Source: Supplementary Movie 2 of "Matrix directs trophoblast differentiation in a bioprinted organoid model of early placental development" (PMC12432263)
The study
The authors culture ACH-3P cells, a human first-trimester trophoblast (placental) line made by fusing primary trophoblasts with a choriocarcinoma line, in three dimensions. They compare Matrigel with a synthetic polyethylene glycol (PEG) gel laid down by a drop-on-demand bioprinter.

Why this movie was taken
It is the time lapse of the bioprinted condition; a companion movie shows Matrigel. Dissociated, filtered cells were printed at 10,000 per well in a gel of about 1.1 kPa, over an inert base that prevents flat attachment. The standard gel is 'blank' PEG without adhesion peptides, with an MMP-cleavable component; the movie's own label does not state the formulation. Cells were kept in basic growth medium, changed every 3–4 days. No drug or fluorescent marker is indicated. Single transmitted-light panel (IncuCyte, ×10 brightfield/phase, one image every 6 h). Printed clock: 0 d 0 h to 10 d 18 h. Scale bar 900 µm; field 3.98 × 2.93 mm. The paper does not identify the large dark circles in the first frame or the wavy background texture.

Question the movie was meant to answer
What do the cells do in this gel over time, and how do they behave towards the gel and each other?

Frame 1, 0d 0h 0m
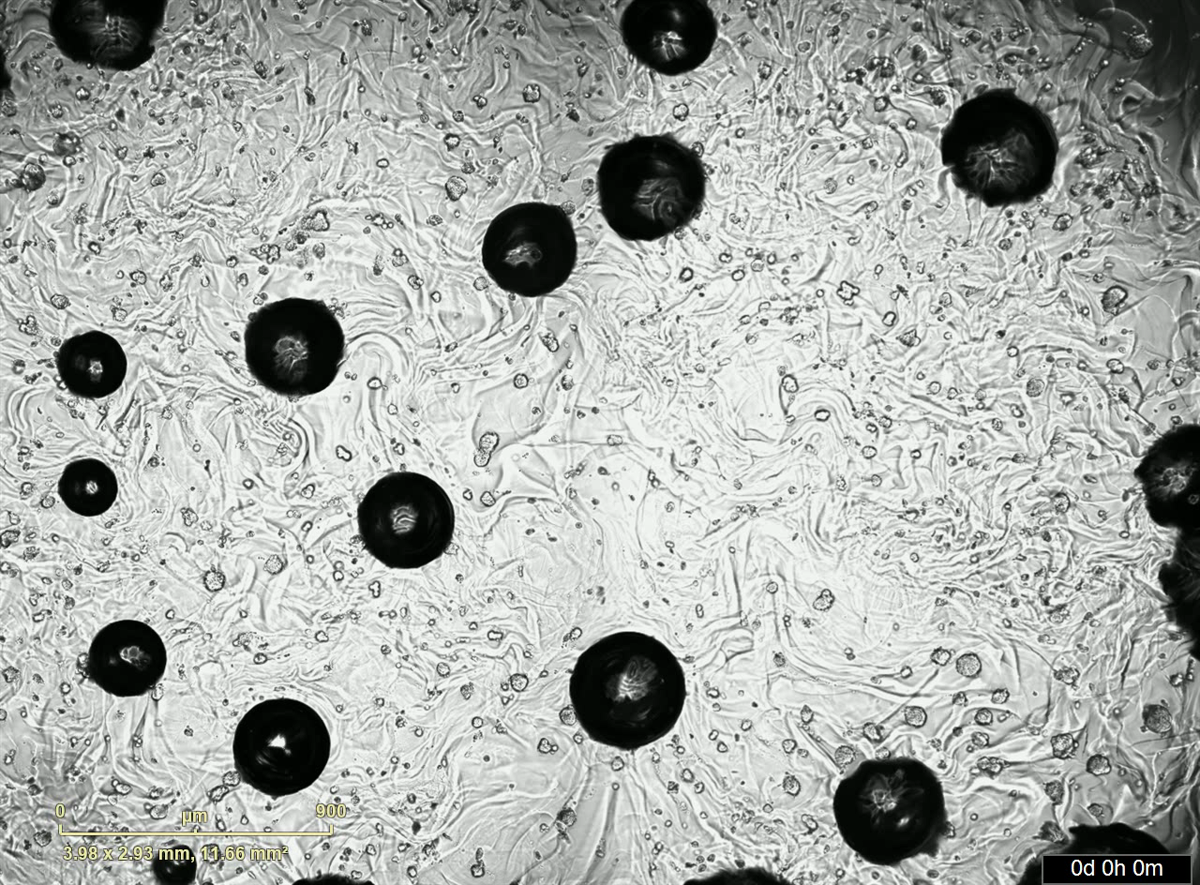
ACH-3P cells behave in part like the cytotrophoblasts of the early placenta: an epithelial stem-like population that holds together through cell-cell junctions, divides, and can either fuse into syncytiotrophoblast or become invasive extravillous trophoblast. In flat culture the line is already mixed, with about 40% of cells carrying the extravillous marker HLA-G (PMC2263055). Here the cells start out scattered through a soft PEG gel. If it is the standard blank formulation, it offers integrins no adhesion peptide to grip, though matrix metalloproteinases from the cells can cut its crosslinks. The inert base denies them a flat surface, so the experiment asks whether they survive, divide into organoids, move and merge, or invade, when their main partners are each other and whatever matrix they secrete.

At time zero most cells have not yet built any tissue. Most are rounded singles about 15–30 µm across, spread at different depths, since some are sharp and others blurred. A few lobed or round clumps, up to roughly 110 µm long, probably escaped dissociation or stuck together during printing, and could give some organoids a head start. No cell shows obvious spreading or protrusions, as expected just after embedding, and viability cannot be judged without a marker. The wavy texture is probably unevenly mixed gel, and the smooth dark spheres, mostly 180–380 µm wide, are probably trapped air bubbles rather than organoids.

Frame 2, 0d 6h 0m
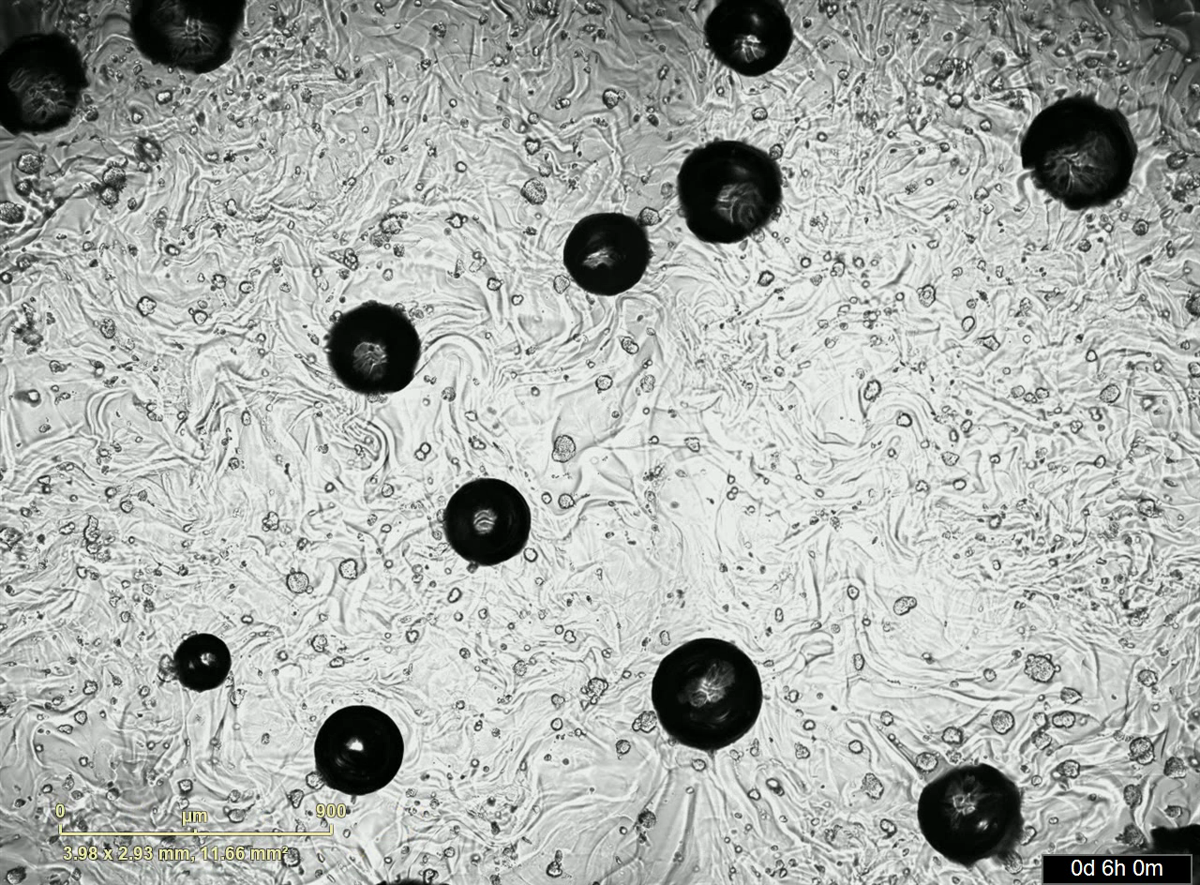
The cells begin to organise locally: clumps that touch or nearly touch draw together, while isolated cells mostly stay put. Near the middle of the field, an elongated two-lobed clump shortens from roughly 110 to 90 µm and becomes rounder, and several other small clumps look smoother or tighter. This is probably early compaction, with cadherin junctions forming or strengthening and cortical actomyosin pulling neighbours together, though rotation or a focus change could account for some of it. Most cells remain rounded singles, and six hours is too short to show clear proliferation.

At lower right, cells also change partners. A clump about 55 µm wide beside the largest aggregate disappears except for a small dark remnant, while that aggregate widens from about 85 to 100 µm and gains rounded cells around its rim, so the clump was probably captured. Nearby clumps seem to shift about 50 µm and pair up, though images six hours apart leave their identities uncertain. Elsewhere, cells and gel texture shift together, which is displacement of the field rather than migration; most cells barely move relative to the gel and extend no obvious protrusions, consistent with confinement and little adhesion.

The dark spheres shrink, and the smallest disappear, which supports the bubble reading.

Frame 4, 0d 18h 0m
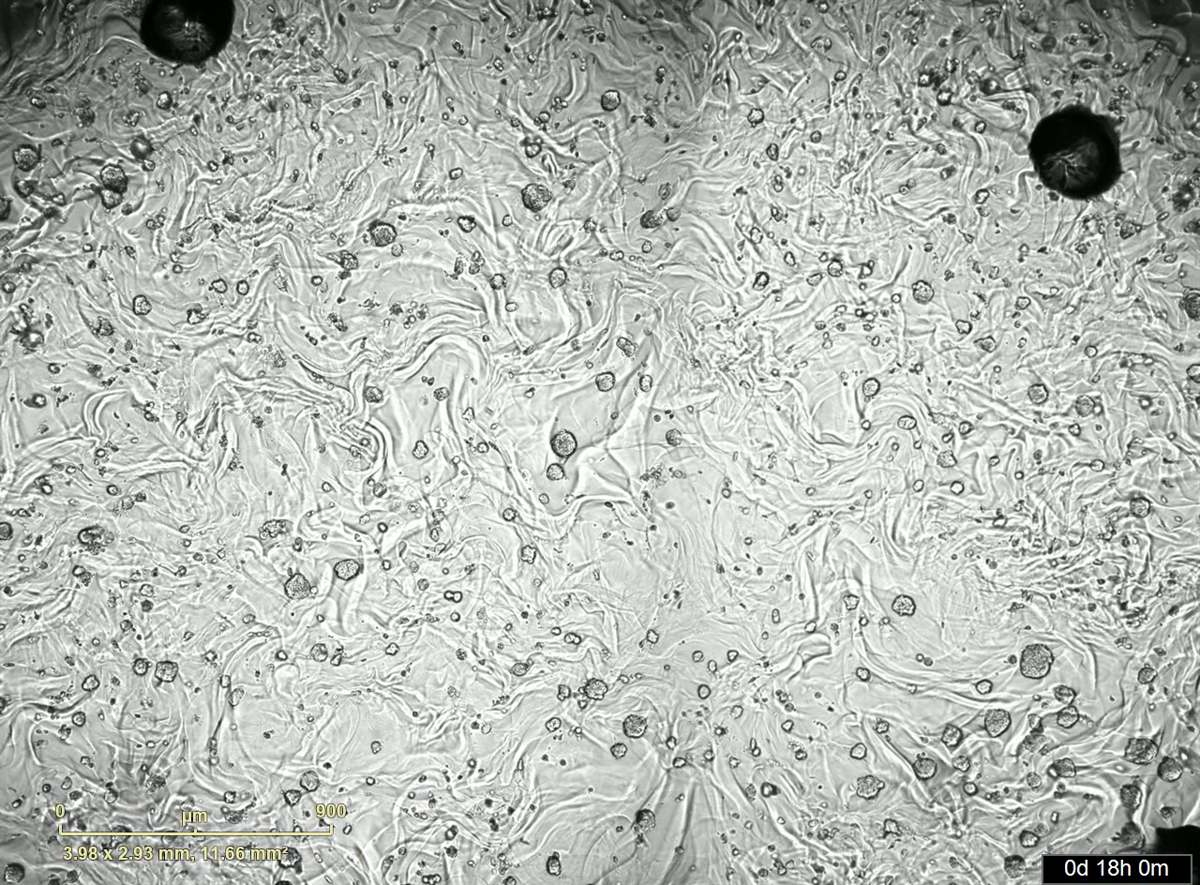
The cells are consolidating into round aggregates, and some are probably now growing. Irregular clumps throughout the gel become smoother and more nearly spherical, which strengthens the compaction reading. The largest, near the lower right, widens from about 100 to 115 µm, and several others enlarge modestly. Twelve hours is long enough for some cells to divide, but capture of neighbours, cell swelling and the sharper contrast could contribute, so proliferation is not proven. Many small bodies remain single or paired.

Near the centre, a small aggregate moves about 80 µm after 12 h and comes to lie beside the larger one, while a single cell next to its starting point stays put. It may have crawled or been pulled, but passive drift through a soft or fluid pocket is also possible, since a nearby bubble vanished in the same interval. The two remain distinct, so they have not fused. No aggregate shows invasive strands, and most of the bubbles have gone.

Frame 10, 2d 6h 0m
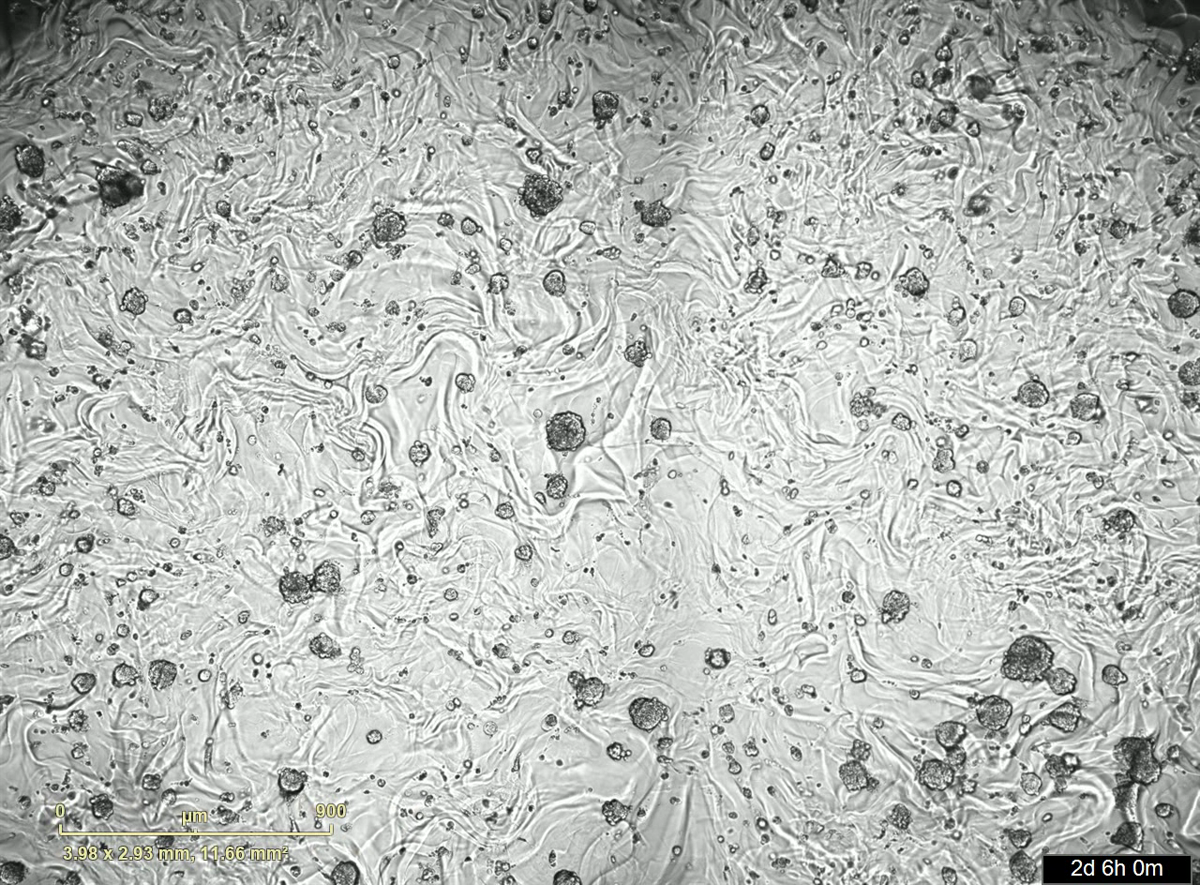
The aggregates are now growing substantially, and proliferation has become the likeliest main cause. The large one near the centre widens from about 90 to 130 µm and the largest at lower right from about 115 to 165 µm, roughly a threefold rise in volume over 36 h if nearly spherical. Enlargement is gradual and occurs at many sites, as repeated division would produce, though capture of neighbours may add to it. Their darker, lobed surfaces fit thicker, multicellular bodies.

Aggregates also meet and begin to coalesce. Near the lower-right corner, two bodies about 90 and 120 µm wide become one continuous mass between 1 d 12 h and 1 d 18 h. At left centre, another pair closes from about 170 to 110 µm between centres and now touches across a waist, probably joining through junctions, whether crawling or yielding gel brought them together. Nearness does not guarantee merging: beside the large central aggregate, a smaller one, probably its earlier companion, now lies clearly apart.

Growth is uneven. Many small bodies barely change, and one aggregate at right centre loosens into granules, perhaps through death or lost cohesion. No clear invasive strands radiate from the aggregates.

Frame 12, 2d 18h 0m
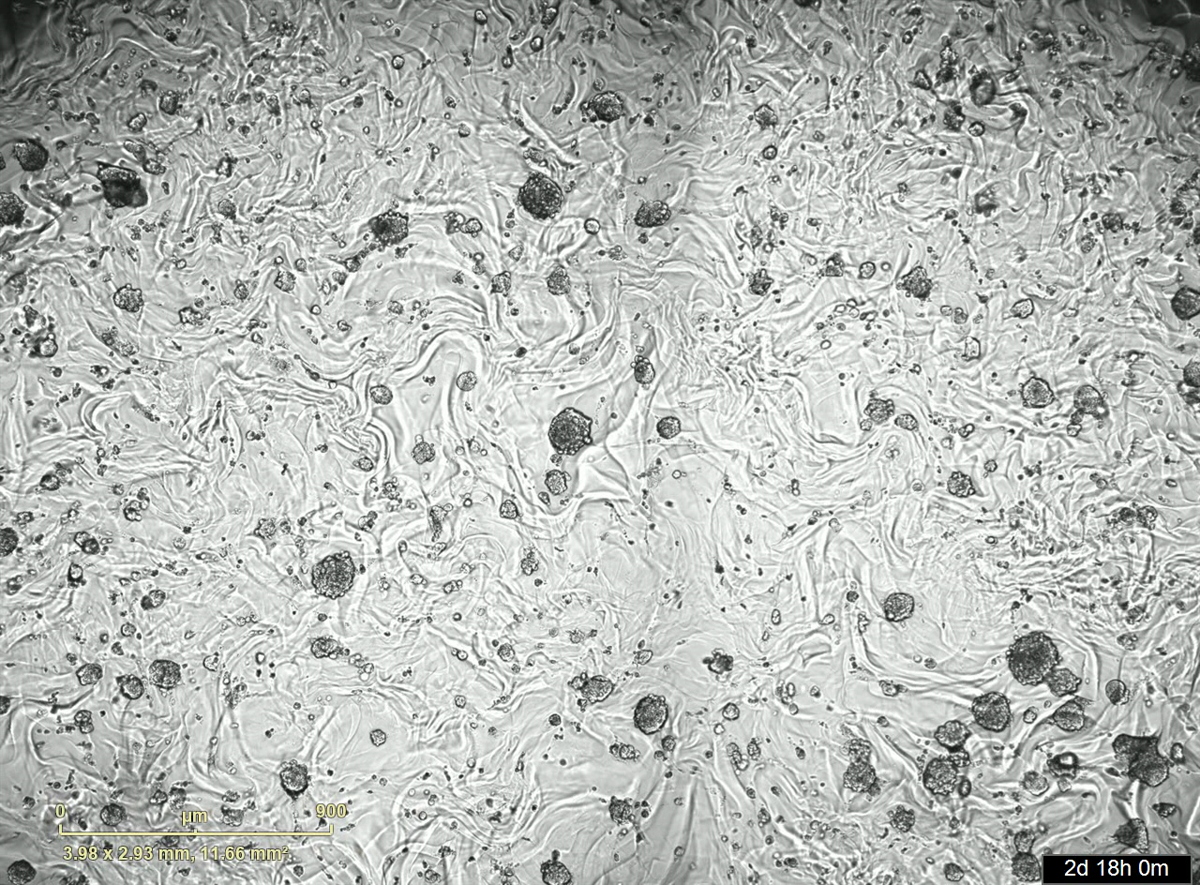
Coalescence now goes through its full course at left centre. The touching pair loses its waist within 6 h, becoming one oval about 175 µm long, and by 12 h it is a nearly round body about 145–160 µm across, lying where the right-hand partner had been. This two-step merging and rounding suggests that its cells can rearrange: new junctions probably join the surfaces, then adhesion and cortical tension reduce the exposed area, as in other cohesive tissues. The right-hand end may have been held more firmly, so that contraction drew the rest towards it. The movie does not show syncytial fusion, which would require cell membranes to merge.

Near the lower-right corner, the body below the earlier merged mass also leaves its place within 6 h and was probably drawn in. The upper-central aggregate, by contrast, stays one body of about 140–145 µm whose beaded surface becomes a little smoother, without visibly taking in its neighbours. Merging therefore contributes to enlargement, although modest widening of the largest lower-right aggregate fits continued proliferation. The central companions still remain separate, so contact seems to be the limiting step.

The granular right-centre aggregate looks compact again, making irreversible breakdown less likely, but another farther right now looks fragmented. Invasive strands remain absent.

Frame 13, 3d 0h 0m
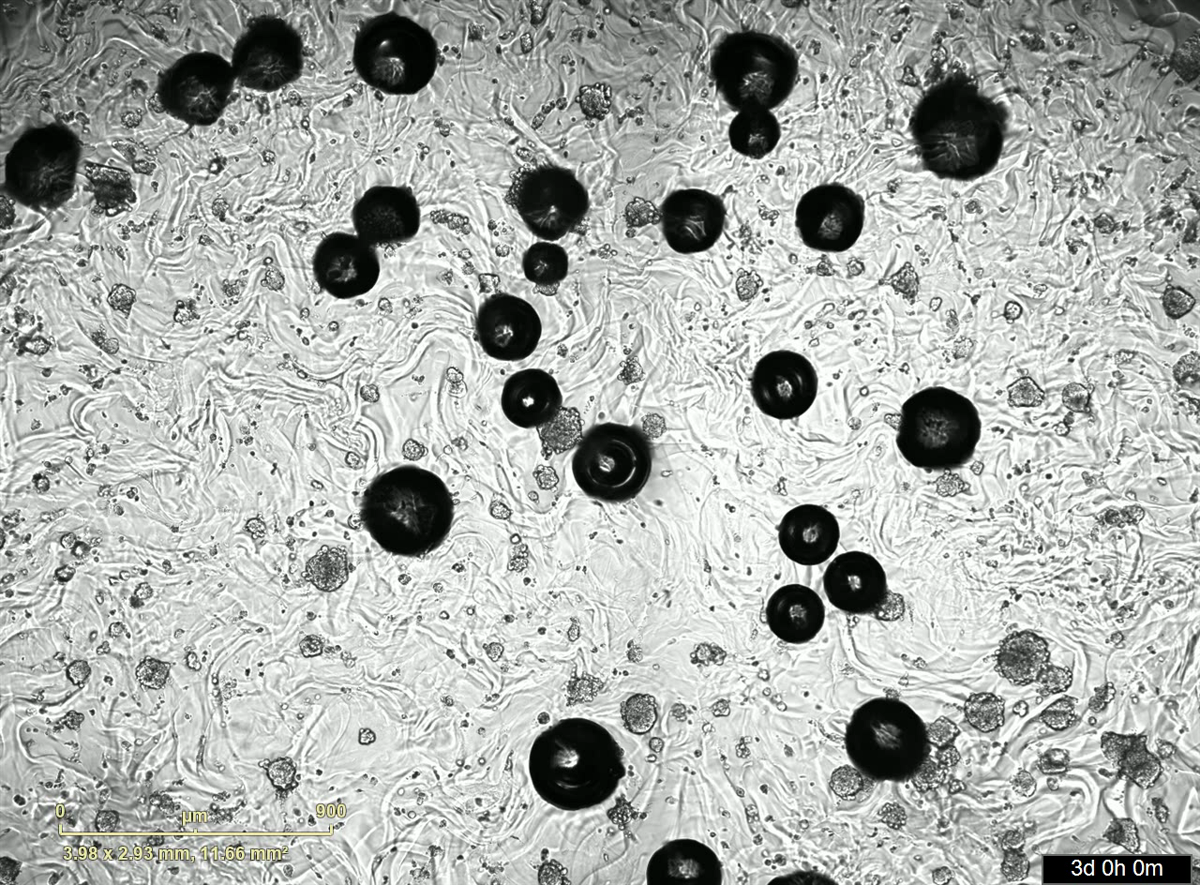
Most aggregates hold their positions and identities through what was probably the first medium change, with little resolvable growth or merging in these 6 h. About two dozen smooth dark spheres, roughly 140–310 µm wide, now cover the field, many where only single cells or empty gel lay before, so cells could not have built them. They are probably gas bubbles, perhaps released as fresh medium warmed, which fits the scheduled change and strengthens the earlier bubble reading.

Not every body is anchored. At right centre, the aggregate about 85 µm wide that had just recompacted is gone from uncovered gel, while the single cells and small clumps beside it stay. Flow probably carried it away, which suggests that it was only loosely held.

The large lower-right and left-centre aggregates keep about the same width, and the central companions remain separate. Aggregates throughout look paler, with coarser, more scalloped margins. Marginal cells may have rounded up or loosened after the disturbance, but a change this simultaneous could equally come from altered focus or illumination, so it does not establish lost cohesion. Aggregates beneath bubbles, including the upper-central sphere, cannot be fully judged. No visible aggregate sends out invasive strands.

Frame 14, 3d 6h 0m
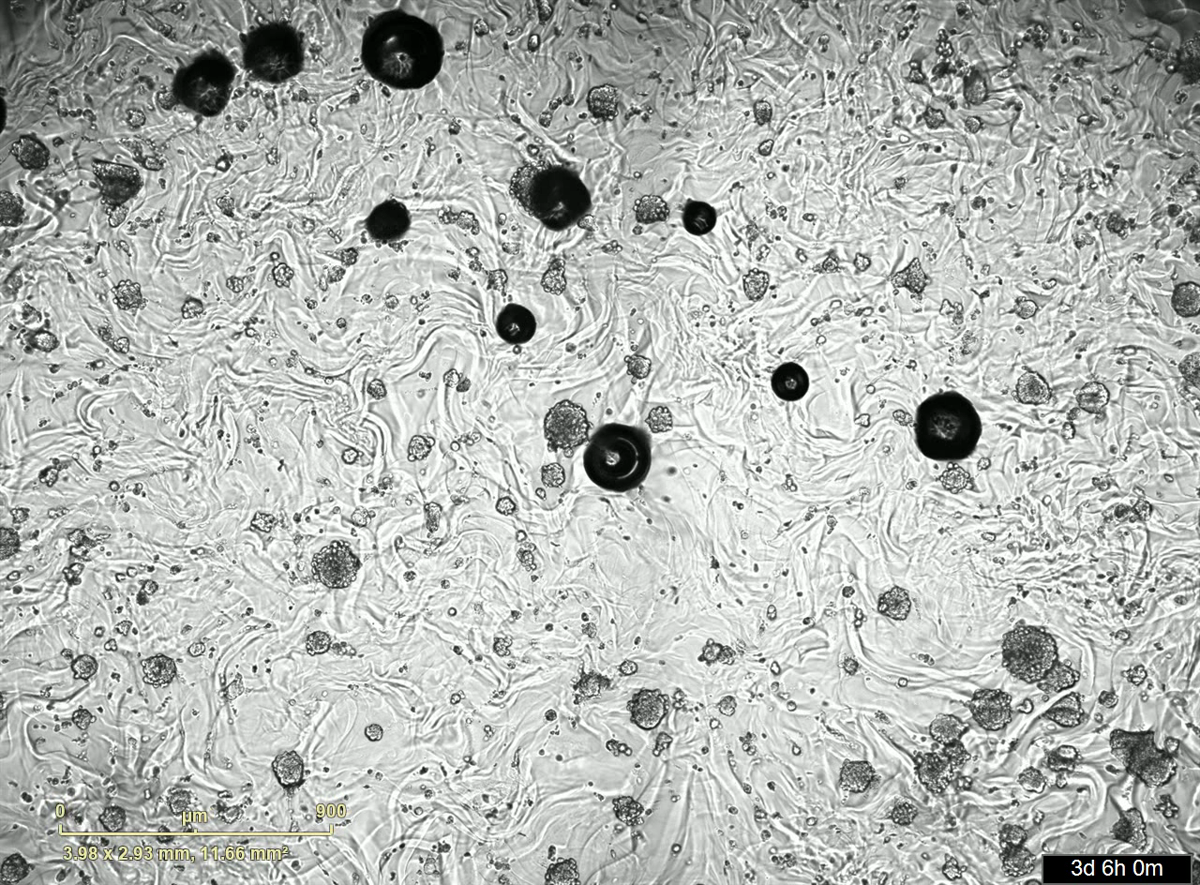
Nearly all aggregates come through the bubble episode intact, with little resolvable growth or merging in these 6 h. Most dark spheres have vanished and several others have shrunk, strengthening the gas-bubble reading. Where they clear, cell bodies reappear: a compact aggregate about 110 µm across at right centre, and at lower right a cluster of touching aggregates. These cells were therefore hidden rather than destroyed, though viability remains unknown. The nearby site at right centre that lost its aggregate at the disturbance stays empty, so that body really left.

Aggregates throughout the gel look darker again, so their earlier pallor was probably optical. Their beaded margins remain, now sharply resolved as rounded cells bulging from the surface, which suggests a real surface feature. Outer cells may be rounding to divide, or adhering less tightly than those inside; in other tissues, shed or dying cells can look similar.

The large central and left-centre aggregates remain about 150–160 µm wide, and the central companions stay separate, again showing that nearness alone does not bring about merging. No clear invasive strands extend into the gel.

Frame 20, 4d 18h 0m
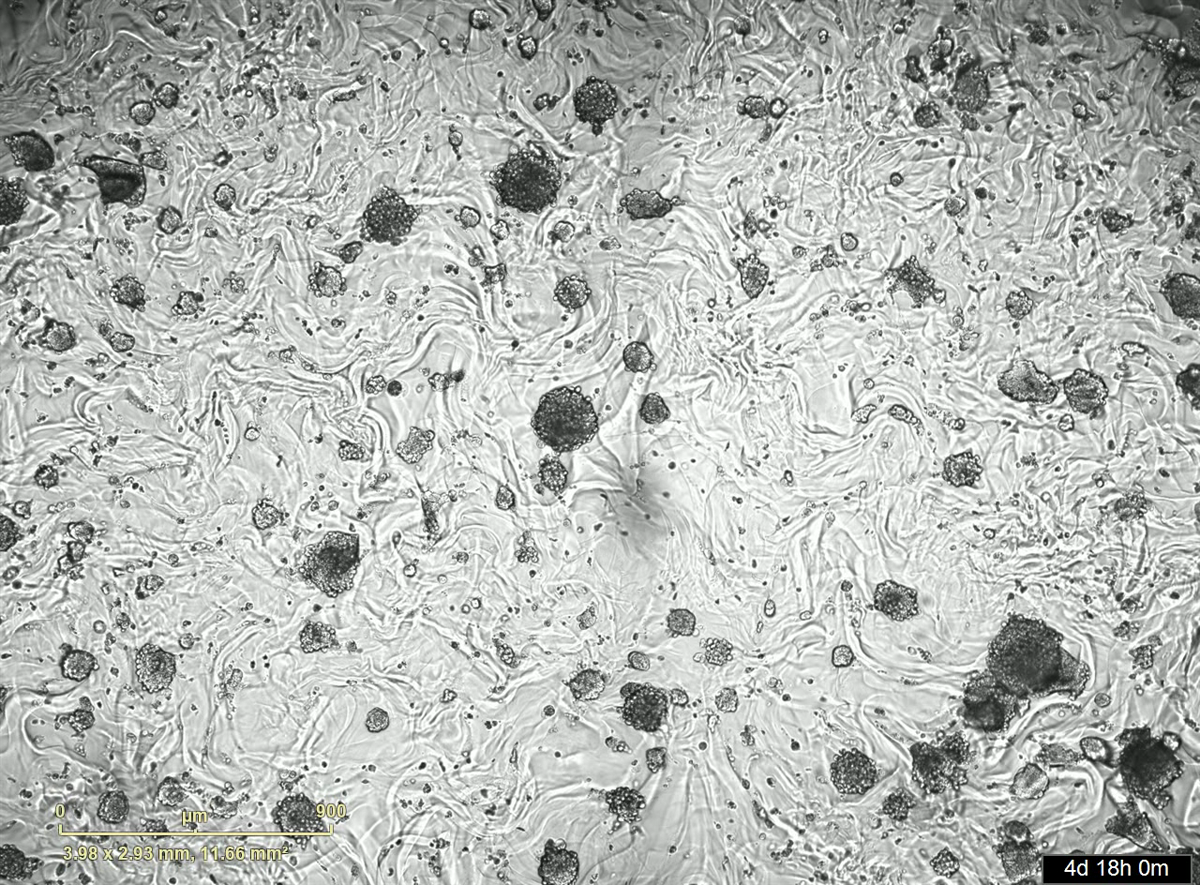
The aggregates have resumed fast growth, and proliferation is the likeliest driver because enlargement is gradual and occurs at well-separated sites. The large central aggregate widens from about 150 to 220 µm, roughly a threefold volume gain in 36 h if spherical, without engulfing its companions. Aggregates throughout also darken, consistent with thicker, denser tissue, though cell death inside cannot be excluded.

Growth itself now creates contact. At right centre, two neighbours expand until their edges meet, with their centres little changed. At lower right, the largest aggregate becomes continuous with adjacent ones, forming a lobed mass over 300 µm long that has not yet rounded up.

Small clumps above and beside the central aggregate become smoother, suggesting continued compaction, while an angular one farther right stays ragged. Many single cells barely grow, so size differences widen. The bubbles are gone, and the uncovered upper-central aggregate is intact, about 220 µm wide. No clear invasive strands appear.

